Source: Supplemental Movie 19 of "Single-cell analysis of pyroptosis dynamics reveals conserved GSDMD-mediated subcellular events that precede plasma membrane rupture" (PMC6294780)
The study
The authors trigger pyroptosis, a lytic form of regulated cell death, in primary mouse bone marrow-derived macrophages and follow single cells by live spinning disk confocal microscopy. Gasdermin D (GSDMD) is a pore-forming protein cleaved by inflammatory caspases.

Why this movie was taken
It compares wild-type and GSDMD-/- macrophages, primed with Pam3csk4 and then transfected with LPS (2 µg/ml, with Fugene), a stimulus of the caspase-11 (non-canonical) pathway. Cells were preloaded with TMRM (red, a dye sensitive to mitochondrial membrane potential); the medium contains Sytox Green (green, a DNA dye that enters cells whose plasma membrane is permeable). Two rows, one cell each: left, differential interference contrast; right, merged fluorescence (maximum intensity projection). The rows are not labelled and the full legend was not available, so which row is which genotype is unsure. One frame every 3 min; the clock is h:min from the start of imaging (00:00 to 05:09), which began 2 h after transfection. Scale bar 10 µm.

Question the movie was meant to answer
How do the TMRM signal, Sytox Green signal and cell shape behave over time after LPS transfection, and do the two cells differ?

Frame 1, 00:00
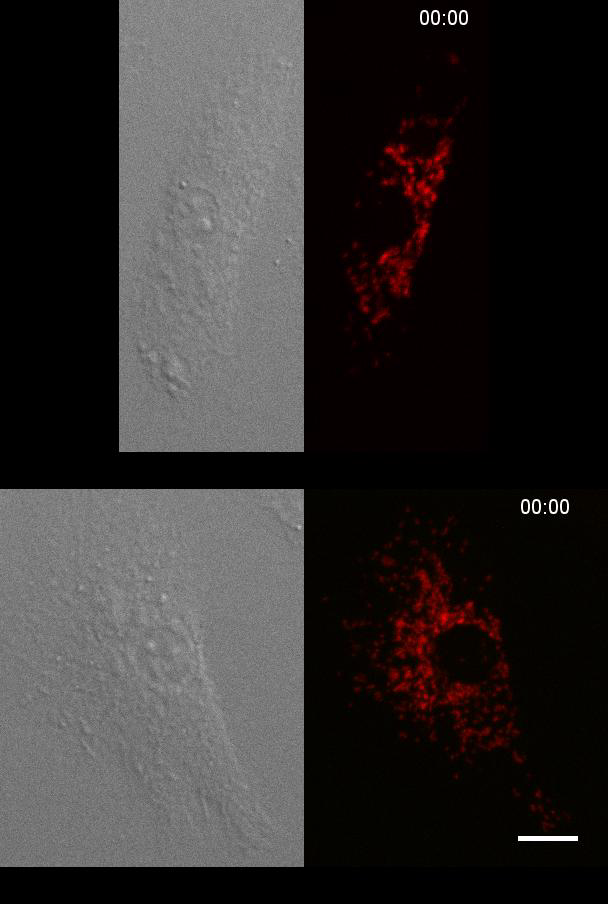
Both macrophages are alive, with energised mitochondria and intact plasma membranes, although LPS was delivered two hours earlier. TMRM, a cation drawn in by the negative potential of the mitochondrial matrix, marks discrete granules and short rods. These wrap the nucleus and reach into a trailing process in the second-row cell, and gather along one side of the nucleus in the first-row cell. Sytox Green is absent from both nuclei, so neither membrane admits the dye. Both cells lie flat and elongated, with a smooth nuclear outline and nucleoli visible in DIC, and neither is ballooning.

From other work, Pam3csk4 primes macrophages through TLR2, raising caspase-11 levels. LPS that reaches the cytosol binds caspase-11 and activates it, and the protease cleaves GSDMD. The freed N-terminal fragment forms plasma membrane pores that let ions and small molecules cross, and swelling and lysis can follow. GSDMD fragments may also damage mitochondria, while ion imbalance or caspase activity could depolarise them too.

The experiment asks whether potential loss, dye entry and shape change occur together or in sequence, and which of them need GSDMD. Nothing yet reveals either genotype, and how much LPS reached each cytosol is unknown.

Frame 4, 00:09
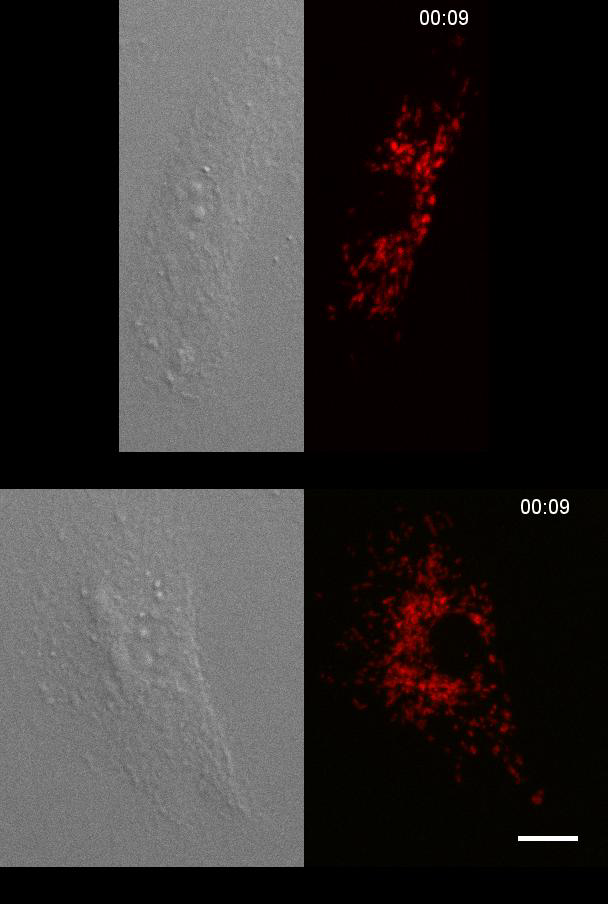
Both macrophages are still alive and motile, and no sign of pyroptosis has appeared in either. The second-row cell draws in its trailing process: the tip retreats a few micrometres toward the body in DIC, the nucleus shifts the same way, and the mitochondria in the process follow, leaving a small cluster at its end. This is probably actomyosin-driven tail retraction during crawling, since the cell stays flat and does not round up. A thicker ridge beside its nucleus may be a dorsal ruffle or simply bunched cytoplasm.

In both cells the mitochondria rearrange within minutes, probably by transport along microtubules, which needs ATP. They keep TMRM as sharp granules and rods, without the lasting dimming or diffuse spread that depolarisation would give. Both nuclei still exclude Sytox Green, so there is no membrane breach large enough to admit the dye, although smaller ion leaks would go undetected. The genotypes remain indistinguishable, as expected if GSDMD pores have not yet formed in number.

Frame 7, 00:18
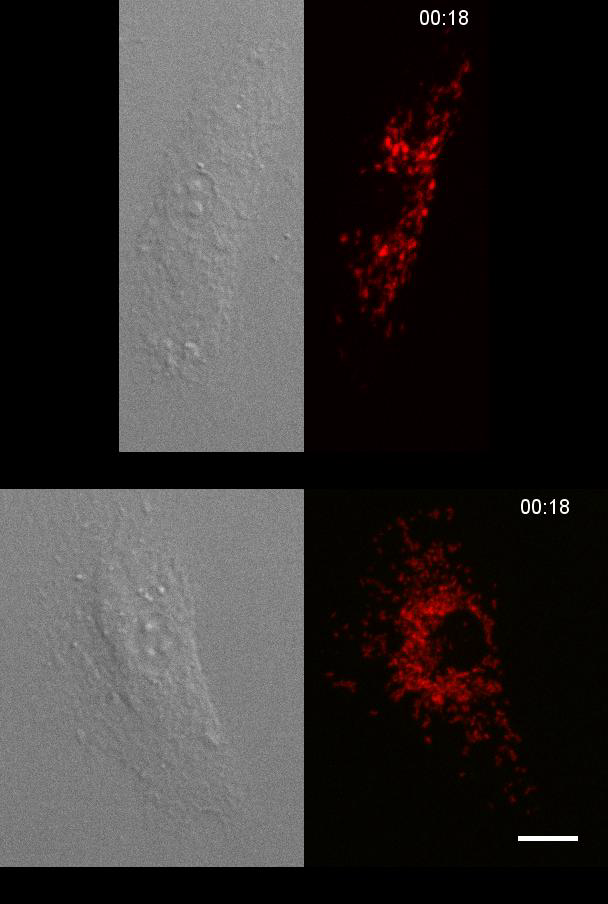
Both macrophages remain in the pre-lytic state, with polarised mitochondria, sealed membranes and active cytoskeletons. The second-row cell has stopped withdrawing its process: the pointed end has broadened into a low, rounded sheet, and the mitochondria clustered at its tip have dispersed as separate granules that reach about as far out as before. This corrects my reading of steady tail retraction; the cell is more likely protruding and retracting in turn, probably through local actin assembly. The ridge beside its nucleus has flattened too, which fits a transient ruffle or fold.

Mitochondria in that cell briefly line up as a continuous arc against the nucleus, then look granular again, so this is rearrangement rather than lasting fragmentation. In the first-row cell they form a file into the narrow end, probably along microtubules. TMRM stays punctate in both cells without sustained loss, and Sytox Green still stains neither nucleus. Any caspase-11 activity so far has not produced detectable damage, and the genotypes cannot be told apart.

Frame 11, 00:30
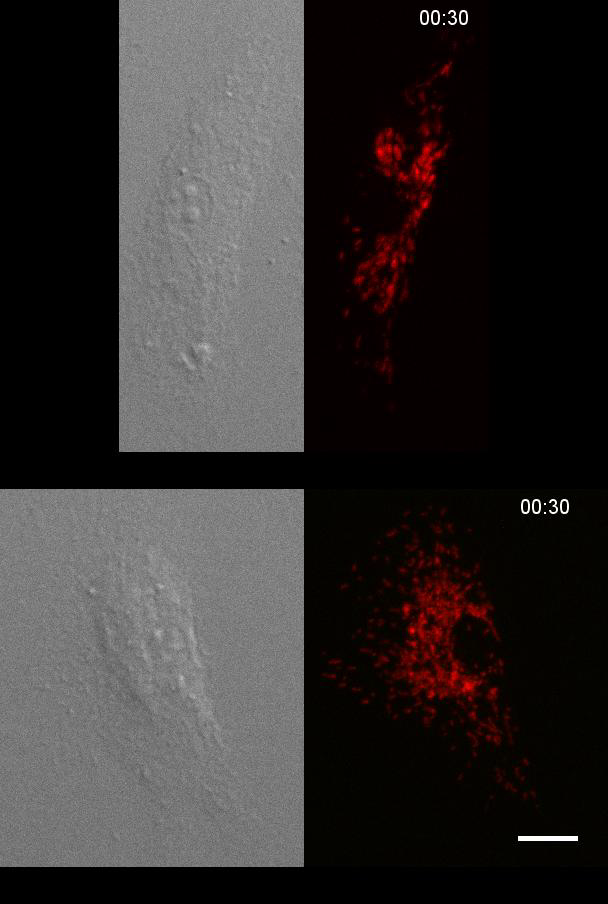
Both macrophages still keep their mitochondria energised and their plasma membranes closed to Sytox Green, so roughly two and a half hours after transfection neither has committed visibly to lysis. In the second-row cell, mitochondria alternate between short rods and finer granules around the nucleus while retaining TMRM. That reversibility points to movement and reorientation, perhaps with some fission and fusion, rather than the progressive fragmentation expected of damage. Folds reappear over its cell body in DIC and partly obscure the nuclear outline, probably renewed dorsal ruffling, since the cell stays spread and its process remains extended.

In the first-row cell, mitochondria gather into a compact, rounded group near the nucleus, joined by a file to those in the broad end. The refractile bodies at that end draw together into a tighter cluster; they could be macropinosomes or other vesicles, or a local membrane ruffle, but DIC cannot distinguish these. Neither cell swells, and nothing here separates the genotypes.

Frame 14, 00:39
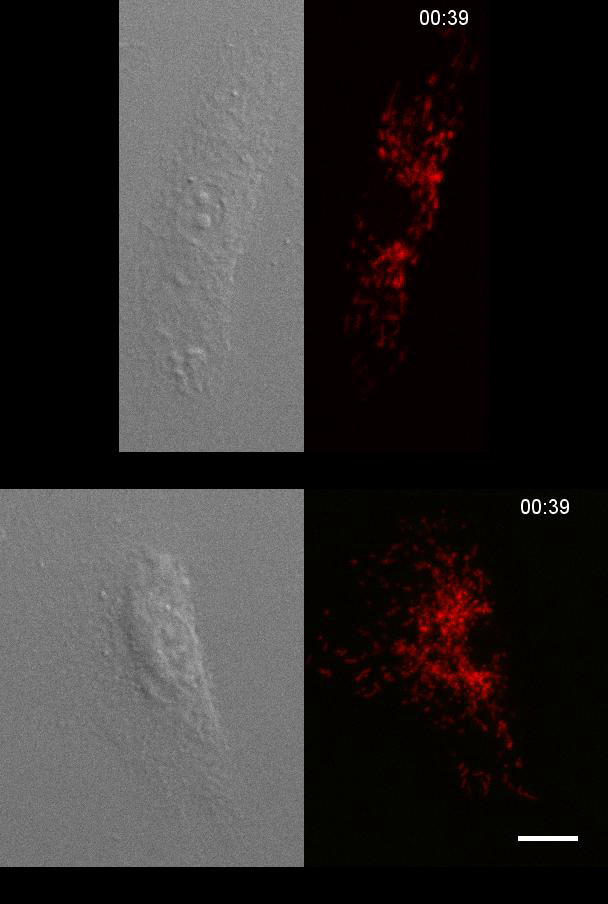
The second-row macrophage gathers its cell body around the nucleus while its outer cytoplasm stays spread. Over nine minutes its central region narrows and gains steeper relief in DIC, with folds ringing the nucleus, yet mitochondria still reach far into the thin sheet and the process. Actomyosin contraction during crawling probably thickens the centre. The earlier folds may therefore belong to this gathering rather than to separate dorsal ruffling. Early rounding before death is possible, but there is no ballooning. A focus shift could add to the relief. Mitochondria in its process briefly align in a file, then separate again into short rods.

In the first-row cell, the rounded mitochondrial group loosens, so it was a passing arrangement, and another cluster tightens on the opposite side of the nucleus. The nucleus itself shifts by 1–2 µm, mostly sideways toward the margin lined by mitochondria and only slightly toward the broad end. The refractile bodies spread into several smaller ones.

TMRM stays in discrete mitochondria and Sytox Green stays out of both nuclei, so the contraction precedes any detectable depolarisation or dye entry.

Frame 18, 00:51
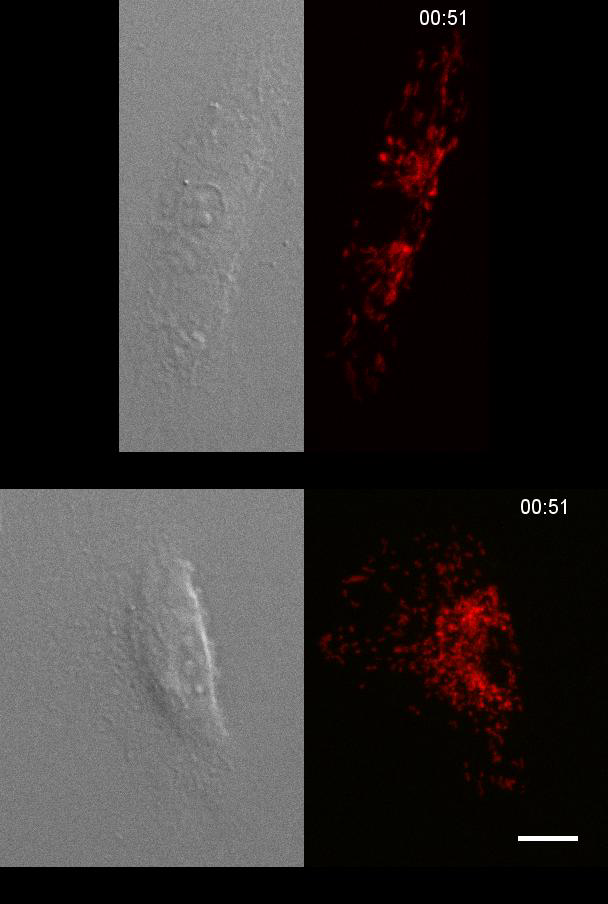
The second-row macrophage continues to gather its body, now pulling up a steep edge along the side nearest the nucleus. This edge appears within three minutes and persists as a sharp ridge in DIC, so the earlier gathering is sustained rather than a passing ruffle. Cortical actomyosin tension probably draws this margin taut and thickens it. Mitochondria pack closer around the nucleus and appear along its outer side too, while others stay scattered through the thin sheet and remaining process. Many now look like short granules, perhaps from fragmentation or from rods seen end-on in thicker cytoplasm. Early rounding before lysis remains possible, but the cell has not ballooned.

In the first-row cell, mitochondria lengthen into files along the cell axis and into the narrow end, with a few rounded bright ones beside the nucleus. Its refractile bodies become fewer and fainter, which favours transient vesicles or ruffles.

Both cells retain TMRM in discrete mitochondria and exclude Sytox Green, so their shapes diverge before any detectable depolarisation or dye entry; this does not assign genotype.

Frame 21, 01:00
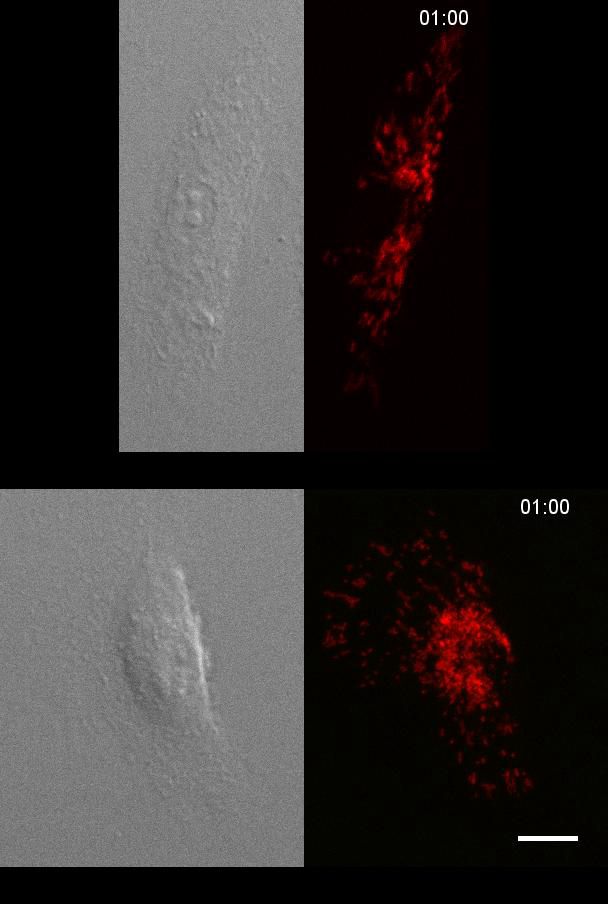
The second-row macrophage gathers further, its central body shortening and rounding around the nucleus without ballooning. The taut margin holds until 00:57, then softens somewhat as the thick region becomes more compact by 01:00. Mitochondria crowd into a denser perinuclear group that leaves less clear space over the nucleus, probably because the thickening cell stacks them above one another in the projection. Those in the thin outer sheet stay spread, and several are distinct rods at 00:54 and 00:57, which weakens my earlier suggestion of fragmentation. Actomyosin contraction still fits best, though early pre-lytic rounding remains possible.

The first-row cell stays flat, with two clear nucleoli. A refractile fold in its cytoplasm moves about 3 µm toward the nucleus over nine minutes, probably a ruffle carried by retrograde actin flow or an inward-moving macropinosome.

Neither cell shows lasting TMRM loss or Sytox Green entry, so the contraction is proceeding with energised mitochondria and no detectable breach to the dye.

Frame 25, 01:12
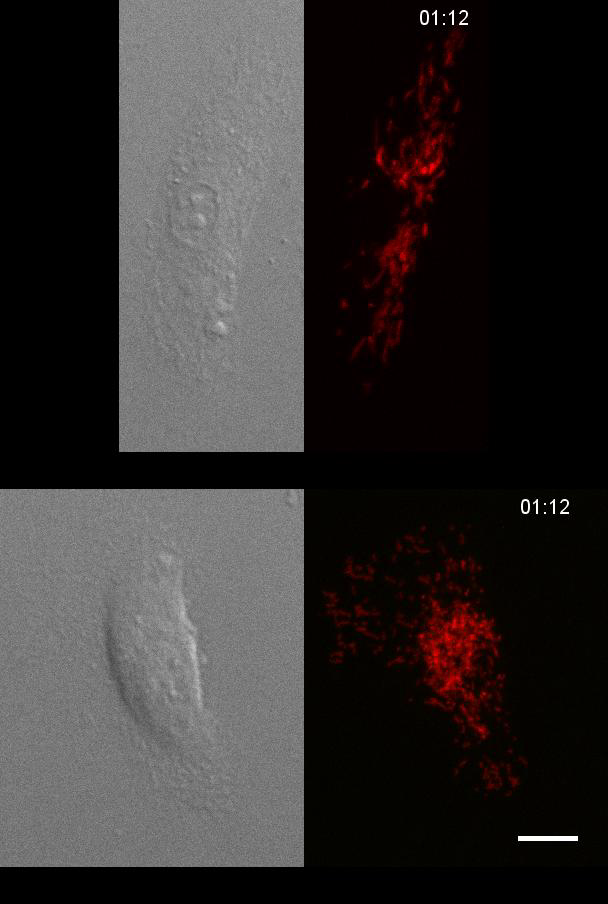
The second-row macrophage now draws its thickened centre out into a smooth, lens-shaped body, so the rounding I described at 01:00 was not a steady progression. A second steep margin forms opposite the taut ridge and moves a few micrometres toward the thin sheet, while the folds between the margins soften. Actomyosin tension and transfer of the cell body toward the sheet could produce this; modest swelling that stretches the folds is also possible, but there is no balloon. Mitochondria stay crowded centrally, and rods, some apparently branched, persist in the sheet, arguing against general fragmentation.

The first-row cell stays flat. Its mitochondria lie as rods along the long axis, and its refractile material shifts about 2 µm and condenses into a rounder body, favouring a vesicle such as a macropinosome over a ruffle.

Both cells retain TMRM in discrete mitochondria and exclude Sytox Green from the nucleus, so the second cell's reshaping still precedes detectable mitochondrial or membrane failure.

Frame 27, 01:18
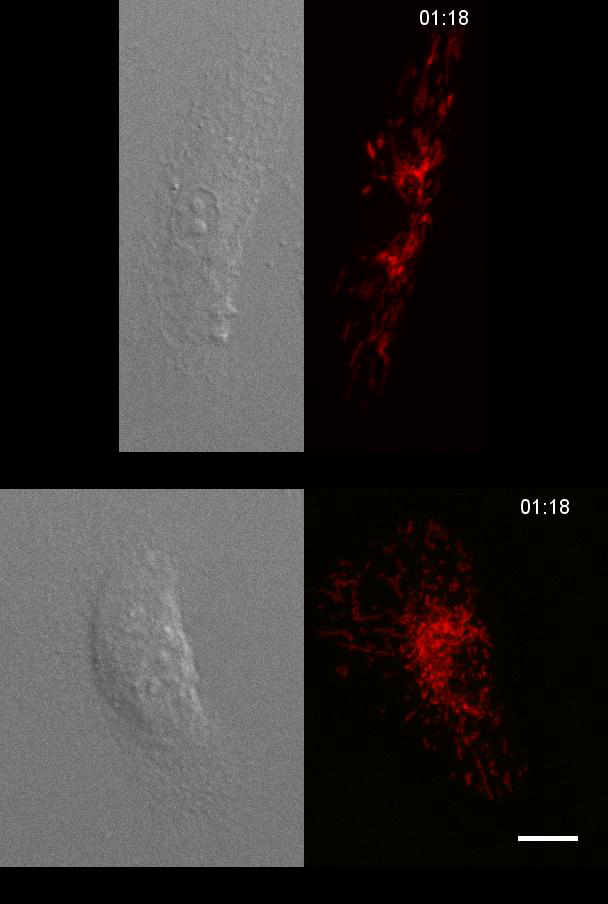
The second-row macrophage relaxes and respreads, so its contraction is reversible. Over six minutes both steep margins soften, the body broadens by a few micrometres toward the thin sheet, and several rounded bodies become visible in DIC. At least one lies inside the mitochondria-free gap that marks the nucleus, so it is probably a nucleolus seen again as the cell thins; others, outside that gap, may be vesicles or vacuoles. Easing actomyosin tension with protrusion into the sheet fits better than the early pre-lytic rounding or modest swelling I kept open.

Its mitochondria stretch into the sheet as long, nearly parallel filaments by 01:18, probably drawn out along microtubules, perhaps with some fusion. This further weakens the case for fragmentation.

In the first-row cell, mitochondria curve around a small clear space beside the nucleus, possibly a vesicle, and form a file past it. The refractile body becomes irregular and divided again, so my macropinosome reading is less secure.

Both cells retain TMRM in discrete mitochondria and exclude Sytox Green from the nucleus; genotype remains unresolved.

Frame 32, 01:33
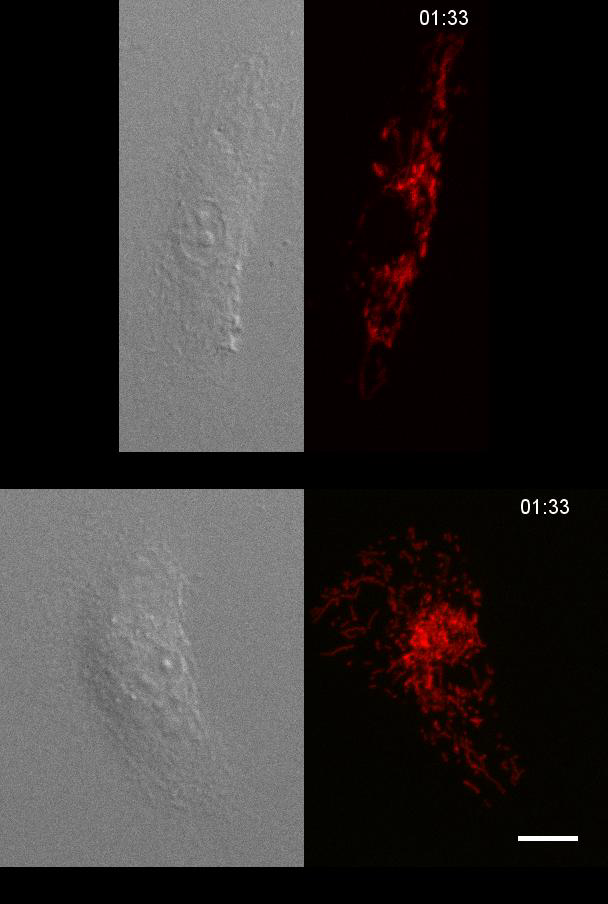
The second-row macrophage contracts briefly again, then flattens, so shape cycling describes it better than a single relaxation. The margin beside the thin sheet's opposite side sharpens at 01:21, the body stays domed through 01:27, and by 01:33 the relief has softened over a broader body, probably as cortical actomyosin tension rises and falls. Mitochondria in the sheet shorten to scattered rods around 01:24, then appear as long, curved filaments by 01:33. Such recovery suggests reorientation along microtubules, perhaps with fission and fusion, rather than progressive damage.

In the first-row cell, the nucleus moves 2–3 µm toward the broad end, and mitochondria bordering it align into a nearly continuous strand, with a thin loop in the broad end by 01:33. Its refractile material stretches along the cell edge, now favouring a marginal fold or ruffle over a macropinosome.

Both cells keep TMRM in discrete mitochondria and their nuclei free of Sytox Green, more than three and a half hours after transfection. Genotype remains unresolved.

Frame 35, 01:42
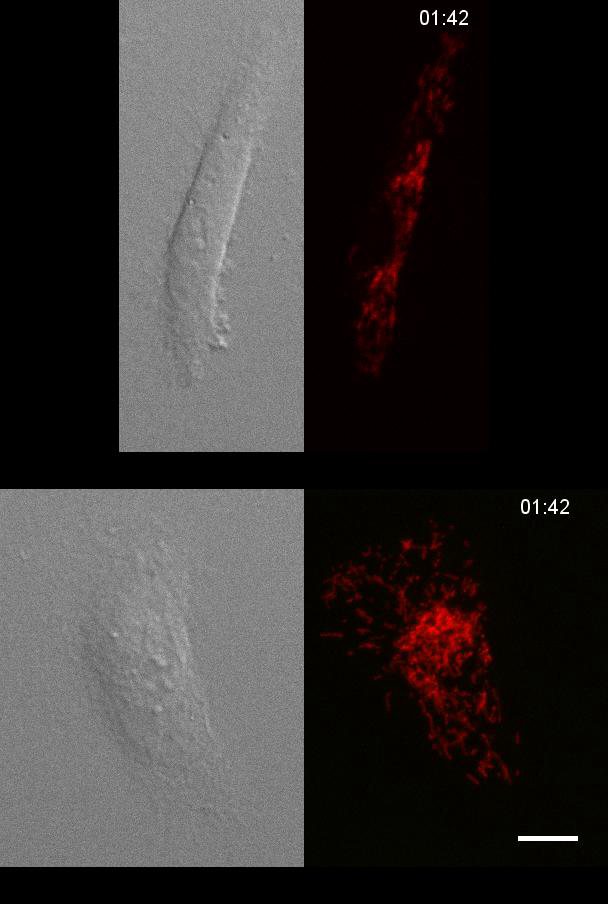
The first-row macrophage suddenly contracts and begins to lose TMRM within the same three minutes. It stays flat through 01:39, but by 01:42 its spread cytoplasm has drawn into a thick, tapering spindle with two steep margins, and the nuclear outline and nucleoli become much less distinct in DIC. A surge of cortical actomyosin tension probably drives this. Calcium or potassium flux through early membrane pores could trigger it, but the second-row cell's reversible contractions show that shape change alone is not evidence of pyroptosis, and there is no balloon.

Its mitochondria already look more beaded at 01:39, then crowd along one side of the narrowed body. By 01:42 they are less sharp and the cell has lost about a third of its TMRM signal, in the narrow process as well as near the nucleus. Early depolarisation is the likelier reading, since the second-row cell's TMRM did not fall when it contracted around 00:51, although blurring and overlap in the thicker cell could contribute. The edge material stays put as the margin forms beside it, supporting a marginal fold.

The second-row cell stays spread and its body softens further, with sharp TMRM rods. Neither nucleus admits Sytox Green, so the first cell's contraction and first TMRM loss precede detectable dye entry. At this frame interval they cannot be ordered against each other.

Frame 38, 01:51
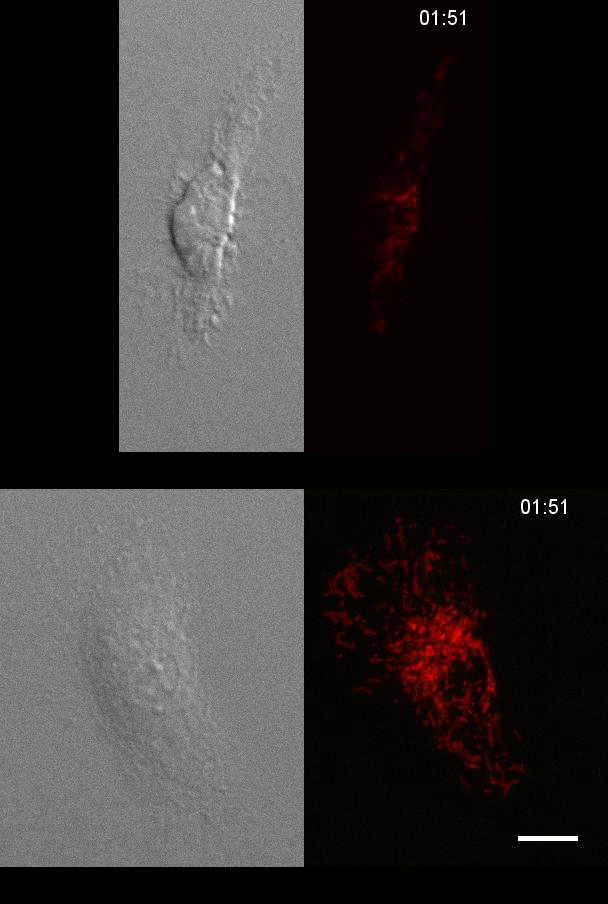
The first-row macrophage is now losing TMRM steeply as it rounds up, with no detectable dye entry. Its spindle shortens into a domed body about 20 µm long by 01:48, leaving thin peripheral cytoplasm crinkled into small folds, blebs or retraction fibres. Actomyosin contraction with loosening adhesion probably explains this better than ballooning. TMRM keeps falling at every frame, in both the perinuclear group and the narrow process, and by 01:51 only about a quarter of its pre-contraction signal remains, in blurred mitochondria. Continued loss in the thin process, and the second-row cell's earlier contractions without such dimming, make depolarisation a better explanation than blurring by a thicker cell.

Ion flux through early GSDMD pores could do this by collapsing the plasma membrane potential, which also drives TMRM uptake, or mitochondria may be damaged directly. Sytox Green still marks neither nucleus, so potential loss precedes detectable dye entry.

The second-row cell stays flat, with a clear nucleus and bright mitochondrial rods. The divergence suggests, but does not prove, that the first-row cell is wild type.

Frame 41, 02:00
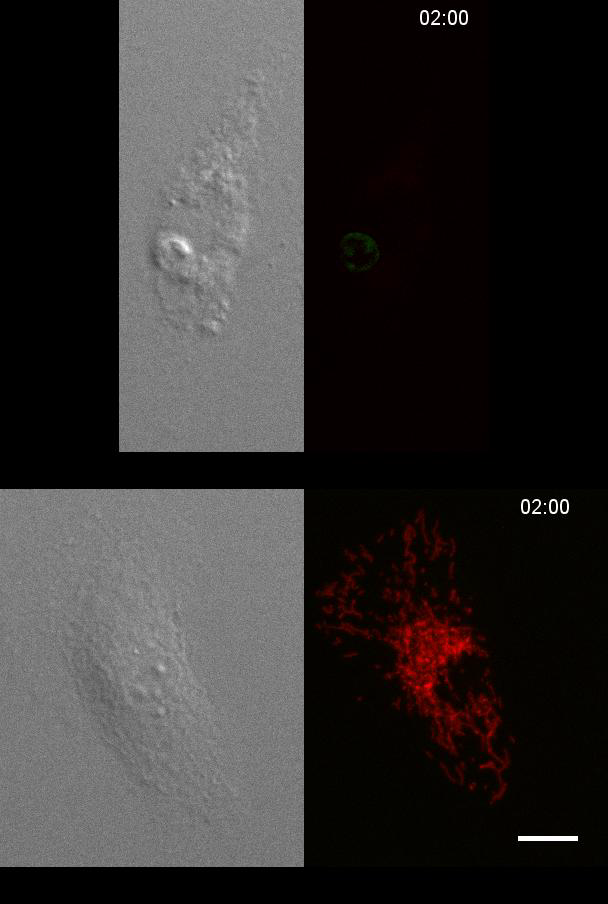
The first-row macrophage completes its collapse: its remaining mitochondrial TMRM goes first, then its membrane admits detectable Sytox Green. TMRM still marks blurred mitochondria at 01:54, but by 01:57 it has faded to a faint haze, probably dye released from depolarised mitochondria. In the same three minutes the steep margins vanish and the domed body slackens into flat, granular cytoplasm around a rounded nucleus. Lost cortical tension and leakage of cytosol through the membrane would explain this; no large balloon is caught.

By 02:00 Sytox Green faintly labels the nucleus, now about 6.5 µm across and a few micrometres nearer the cell edge. The dye marks its rim and a few inner clumps, probably DNA-dense chromatin, and spares the interior. Early pores may have collapsed the potentials before dye entry became detectable, so this order does not show that mitochondria fail first. In macrophages dying through another inflammasome, DNA dyes enter more slowly the larger they are, and TMRM begins to fall within a minute of entry of a small one (PMC5682879).

The second-row cell stays flat and Sytox-negative, its TMRM-bright mitochondria forming longer, curved rods. The contrast strengthens, without proving, a wild-type first row.

